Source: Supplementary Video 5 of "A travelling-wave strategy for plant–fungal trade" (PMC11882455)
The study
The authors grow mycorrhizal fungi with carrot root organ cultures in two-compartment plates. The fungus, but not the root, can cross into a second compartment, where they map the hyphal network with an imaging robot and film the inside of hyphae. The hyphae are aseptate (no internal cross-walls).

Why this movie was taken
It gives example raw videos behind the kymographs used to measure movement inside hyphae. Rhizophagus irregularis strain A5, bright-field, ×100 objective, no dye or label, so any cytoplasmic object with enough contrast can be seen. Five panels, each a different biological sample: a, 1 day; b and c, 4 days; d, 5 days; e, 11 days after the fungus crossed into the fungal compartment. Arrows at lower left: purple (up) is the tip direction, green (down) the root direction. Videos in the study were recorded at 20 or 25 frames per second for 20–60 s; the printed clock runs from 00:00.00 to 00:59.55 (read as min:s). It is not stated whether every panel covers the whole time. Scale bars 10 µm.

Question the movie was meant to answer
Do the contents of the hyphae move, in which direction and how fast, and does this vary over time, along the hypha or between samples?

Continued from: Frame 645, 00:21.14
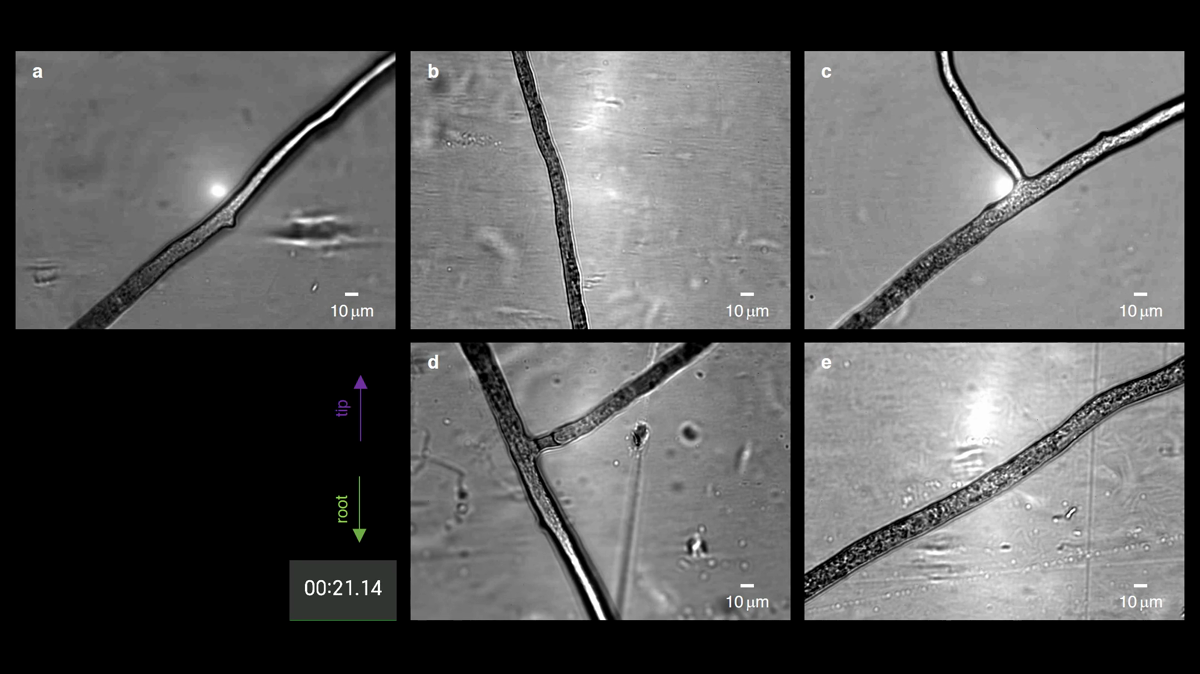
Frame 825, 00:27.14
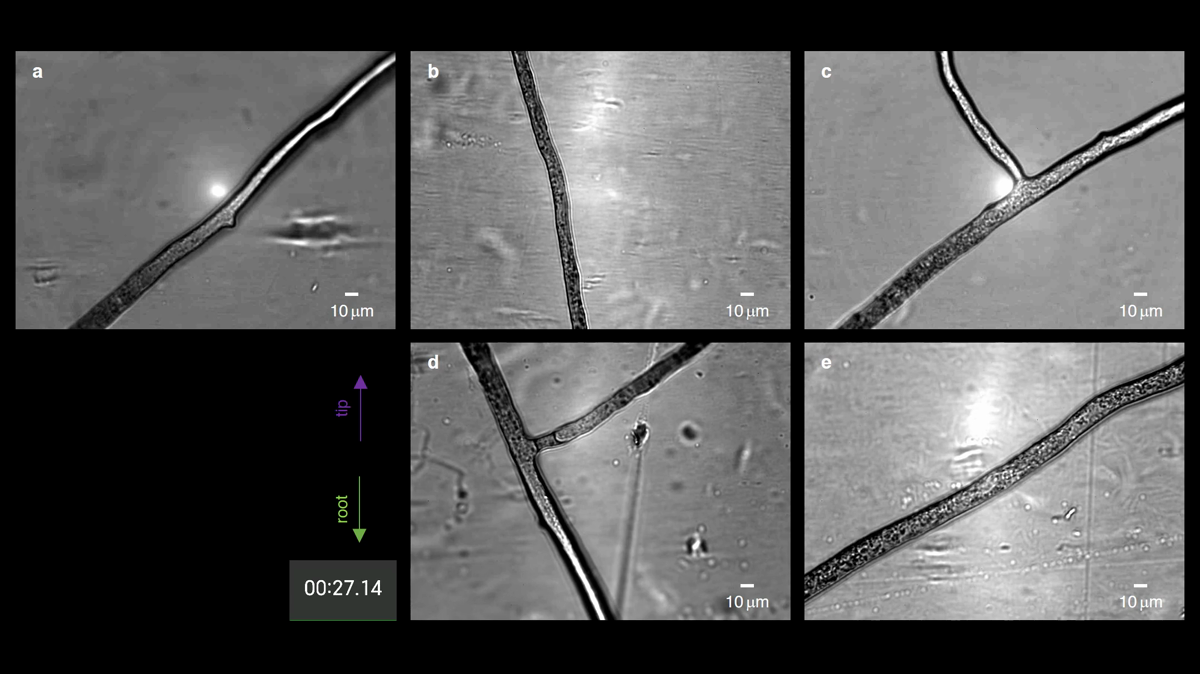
The stream in e runs tipward, fastest at 5-6 µm/s near 21.7 s, then slows, stops at about 24.9 s and turns rootward, reaching about 6 µm/s by the end. Its granules share this course along the whole length in view, which fits bulk movement of the cytoplasm better than independent journeys. The pale stretch midway along e stays beside the same brightly lit background while contents pass through it both ways, so it comes from the lighting and not from cargo.

In b and in the trunk of d, tipward traffic at 5-6 µm/s has now lasted through the whole period without a turn. The rounded boundary in d's side arm holds its place over these seconds, and more granules slip past it toward the tip, so the arm still exchanges material with the trunk. The samples thus divide into steadily tipward hyphae (b, d) and reversing ones (e, and a and c before their clips ended). With so few samples this cannot be tied to age.

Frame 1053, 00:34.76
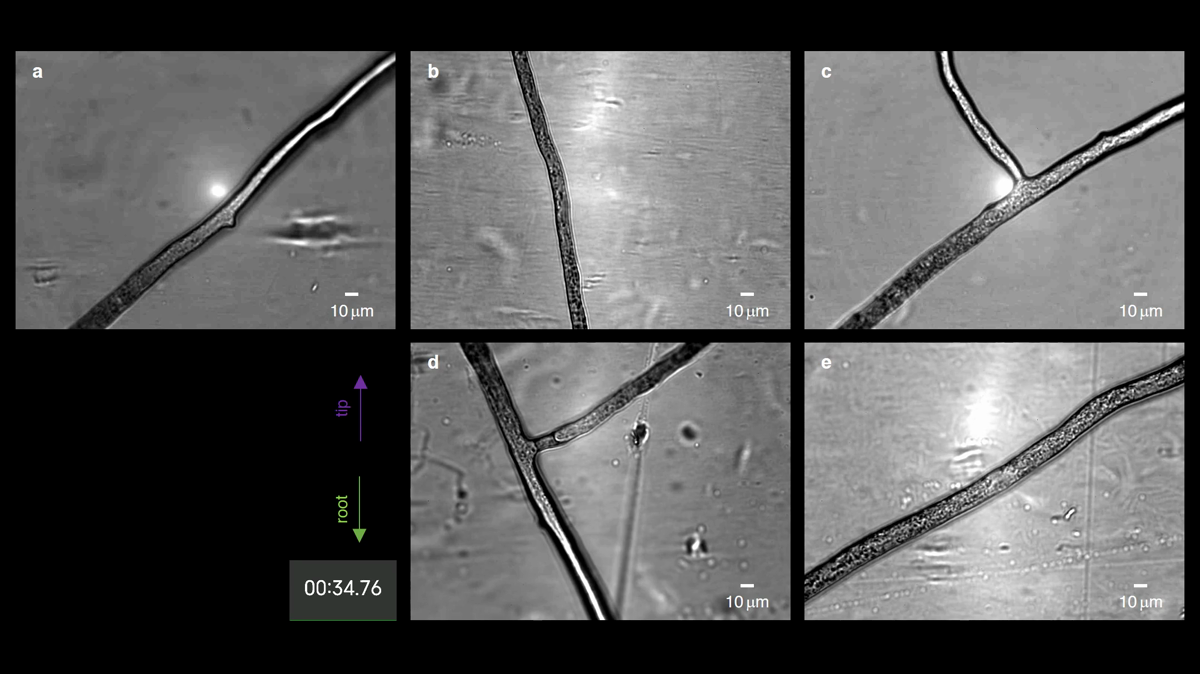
The stream in e runs rootward for the whole interval, fastest at 12-14 µm/s near 30 s and still 8-9 µm/s at the end. Two smooth pockets just rootward of the upper bend at 28.5 s are carried along, each covering nearly 60 µm in about 6 s. The leading one is the patch that reaches the middle of the tube at 34.8 s. They are therefore moving cargo, either vacuoles or cytoplasm poor in organelles, and not hollows in the wall. They travel at about the speed of the surrounding granules.

Along one wall of e, a minority of granules moves the other way, tipward at about 3-4 µm/s, while the rest of the tube streams rootward. Such a lane is most simply explained by granules pulled along the cytoskeleton near the cell edge, although no cytoskeleton is visible. In d, tipward traffic continues at 5-6 µm/s, and a granule travelling rootward along one side of the side arm reaches the rounded boundary at about 30 s. The clip of b ends at 30 s, still tipward.

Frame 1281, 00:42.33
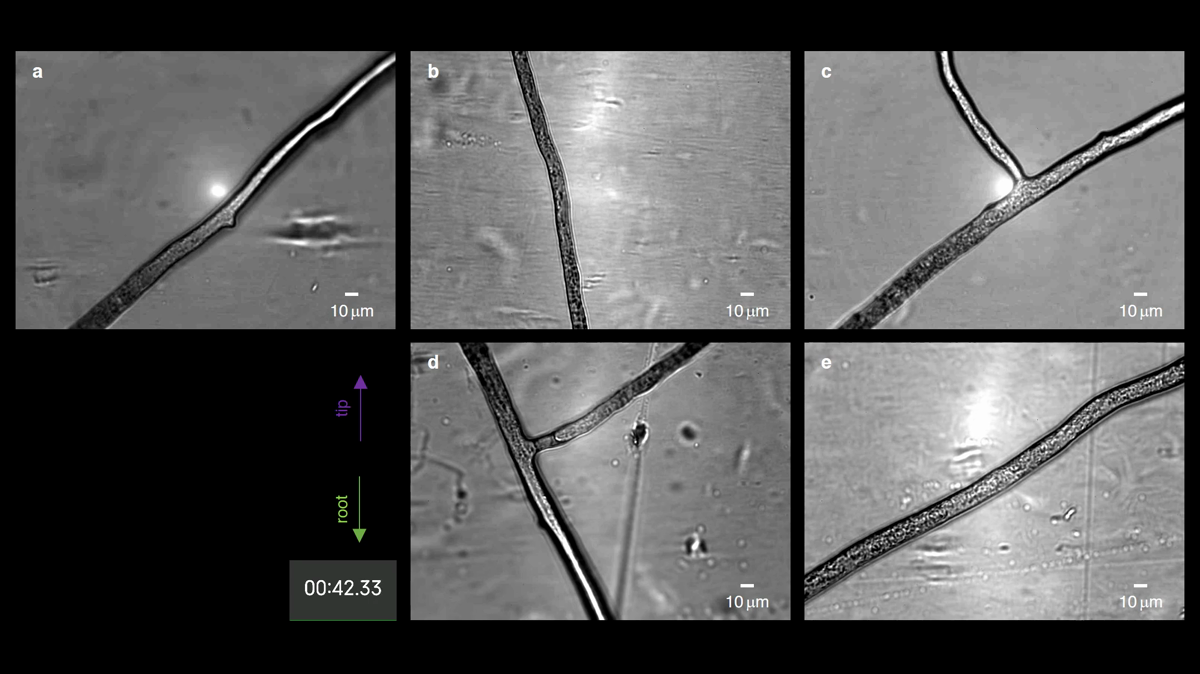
The rootward stream in e runs down, from about 9 µm/s at 35.5 s to 4 µm/s at 38-39 s and almost nothing by 42 s. Granules keep their dense packing while they slow, so this is loss of drive rather than a tube running empty. The decline lasts several seconds, much longer than the braking at about 12 s, so the force that moves this column changes at different rates on different occasions.

The contents of e also look paler and finer, but this has developed gradually along the whole tube since the start, through both flow directions, and small beads of debris beside the hypha have softened into rings. A slow focus drift explains it better than new cargo. In d, trunk granules move tipward at 5-6 µm/s until its clip ends at about 40 s, so this sample shows no reversal in the time recorded. After that only e is still being filmed.

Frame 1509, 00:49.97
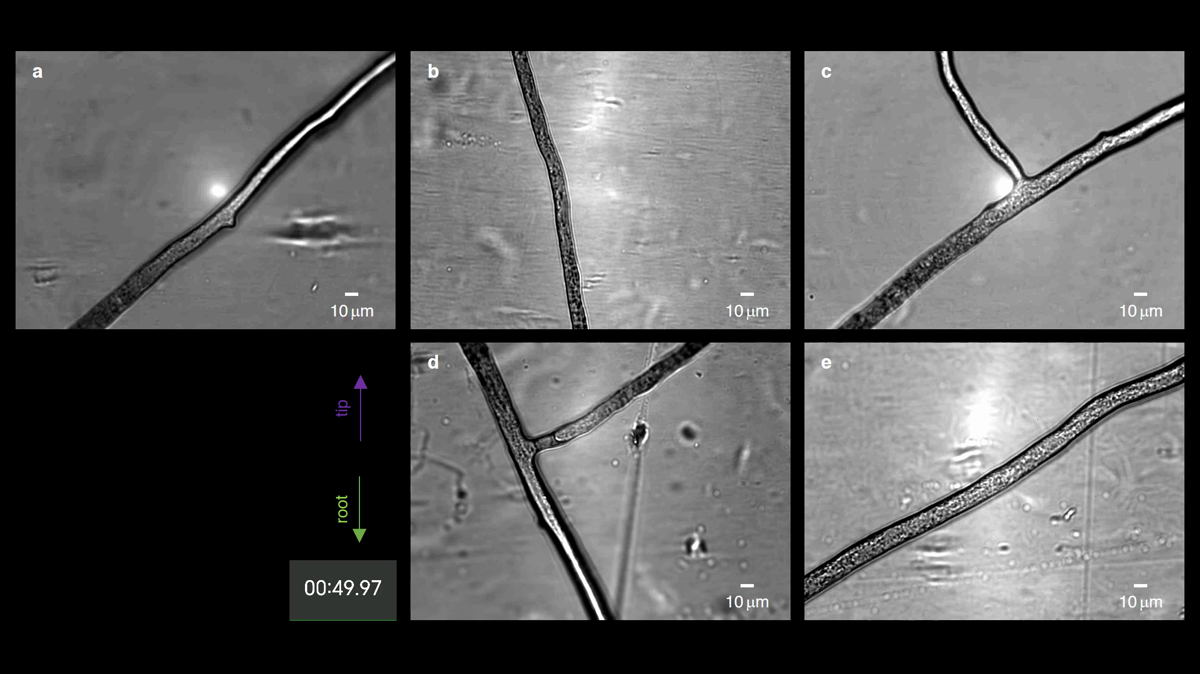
The stream in e reverses at about 42.6 s, and within about a second most granules in the tipward half run tipward at 4-6 µm/s. The start is abrupt compared with the slow decline before it. The root-side half behaves differently: granules there cross in both directions, some tipward at about 5 µm/s and others rootward at about 4 µm/s, so its mean speed is low. Part of the column is thus in bulk flow while a neighbouring stretch carries nearly balanced traffic.

This difference is unexpected for an unbranched, sealed pipe carrying one stream, where the average flow should be the same along its length. Granules outside the plane of focus, or a return lane along part of the wall, could restore the balance. Opposing traffic lets supplies pass toward tips and root at the same time without net movement of fluid. The finer, paler look of the contents still develops gradually and is probably focus drift. Only e is still running; a-d show held images.

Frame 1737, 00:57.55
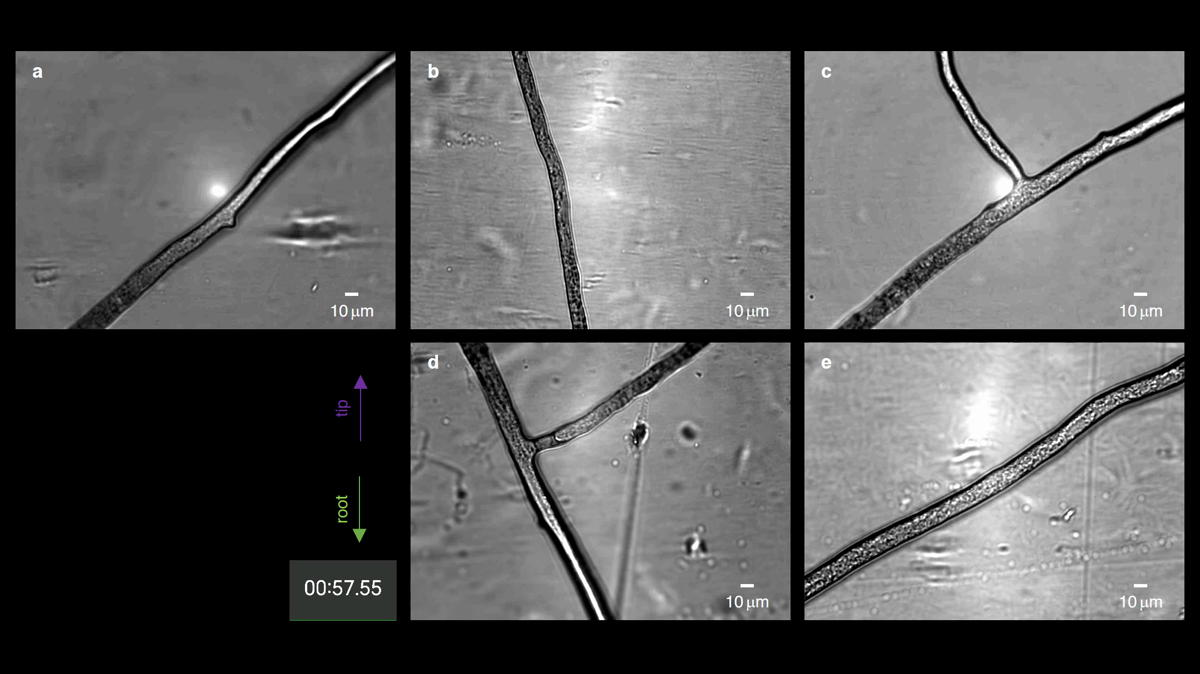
The tipward stream in e reaches its strongest, about 6-8 µm/s between 50 and 54 s in the tip-side half, and then fades to rest by about 57 s. A smooth pocket travels with it, covering nearly 60 µm toward the tip before it stops as the stream stops. Pockets in this tube can thus be carried toward the tip as well as toward the root, so their direction depends on the phase of flow when they are seen. Whether they hold water, phosphate or little of anything cannot be told without a dye.

In the root-side half, granules continue to cross in opposite directions, so the two-way traffic there lasts through the run and is not just the moment of turning. The darker wall outline and paler grain of e progress slowly along the whole hypha while beads of debris beside it blur, which fits focus drift, not loss of granules. The tube keeps its width throughout, neither swelling nor draining.

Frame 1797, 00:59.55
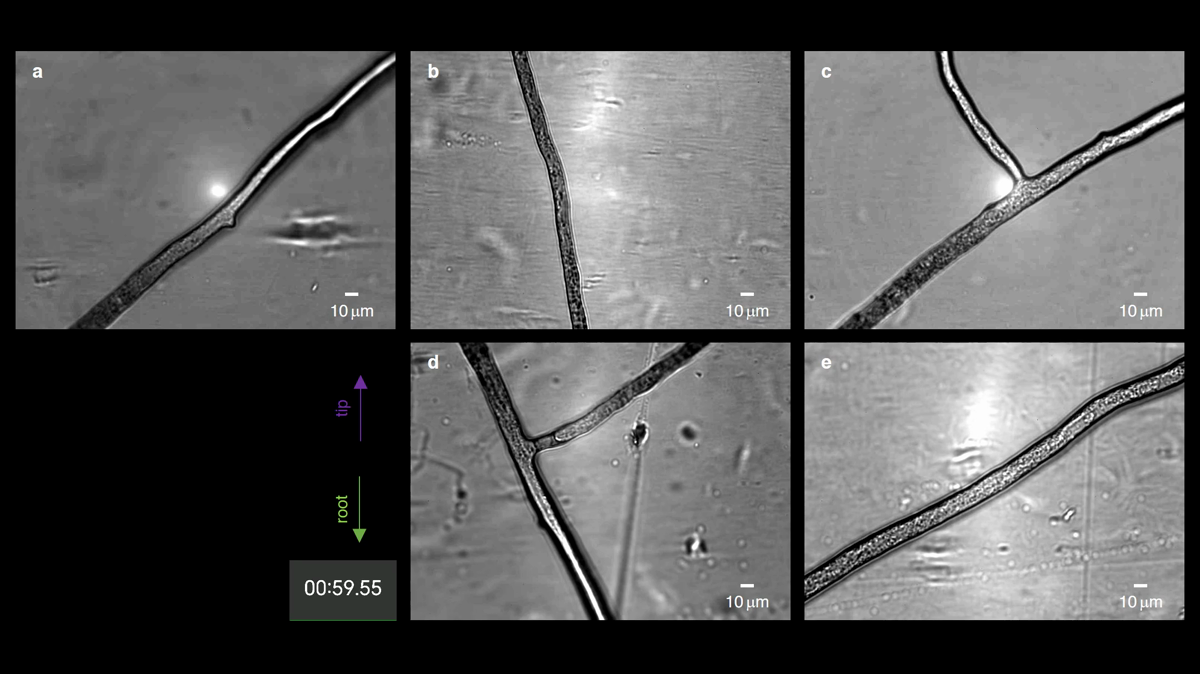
The stream in e has stalled, and for these last 2 s its granules mostly jostle in place, with only a few still creeping tipward. A smooth patch, roughly 15-20 µm long, lies just rootward of the upper bend and does not move, but neither do the packed granules around it. It drifted there while the stream was still running tipward and stopped when the stream did, so it is probably a vacuole or organelle-poor pocket that has come to rest rather than one held at the bend.

The movie ends in a pause much like its beginning in this hypha. A pause in bulk flow costs the fungus little if it is brief, because the contents have been swept past the same places repeatedly; it also shows that the streaming seen earlier was driven, since passive jostling alone gives no net travel. Whether the flow would restart, and which way, lies beyond the film. Samples a-d had already ended.

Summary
*Rhizophagus irregularis* builds tubes without regular cross-walls, so organelles can travel between root and growing tips in one cytoplasm. The fungus takes carbon from the root and returns nutrients.

The contents of all five hyphae move inside tubes that stay fixed and full. In b and d the main traffic is steadily tipward at about 5-6 µm/s (4 µm/s in d's side arm). In a, c and e the main stream reverses. c turns at about 1.9, 5 and 16 s, reaching 16-18 µm/s rootward and 12-15 µm/s tipward. a turns tipward at 13.2 s and back at 15.7 s. e starts nearly still, then turns at 12.5, 17.3, 19.3, 24.9 and 42.6 s, with peaks near 12-14 µm/s rootward and 6-8 µm/s tipward, and stalls from 57 s. Clips a and c end at about 20 s, b at 30 s and d at 40 s; e runs throughout. The gradual paling of e is probably focus drift.

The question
Yes, the contents move, and both directions occur. Speed ranges from rest to nearly 20 µm/s. Movement varies over time, with reversals within seconds, and along a hypha: in e after 43 s the tip-side half streams tipward while granules cross both ways in the root-side half. Opposing traffic shares one tube, clearest in a and e, along the trunk edges in c, in d's side arm, and weakly in b. Earlier work on AM hyphae also found reversals within seconds and two-way transport (PMC6584331). The samples differ, but one per age (two at 4 days) cannot show an age effect. What drives each movement is not reported by the images.

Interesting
1. Some granules keep moving tipward at about 3-6 µm/s while the main stream in a, c or e runs rootward, often near the wall. Two processes may be combined: a pressure-driven flow that reverses, and motor transport along the cytoskeleton. The opposing movement is clear; the causes are a guess. Cytoskeletal inhibitors should stop the steady lane first, whereas an osmotic step should shift the bulk flow.

2. At the fork in c, trunk and in-line arm speed up, stop and turn together, while the other arm barely moves. One arm may have an outlet for flow and the other a closed or balanced end. The unequal sharing is clear, its reason unknown. Following each arm to its tip, or cutting one, would test this.

3. A rounded boundary at the base of d's side arm shifts by about 2 µm and back, and granules pass it in both directions on opposite sides. A large vacuole is more likely than a complete septum. Confidence is moderate. In e, smooth pockets are carried with the stream both ways, one pair nearly 60 µm in about 6 s. A vacuole dye would show whether boundary and pockets are vacuoles.

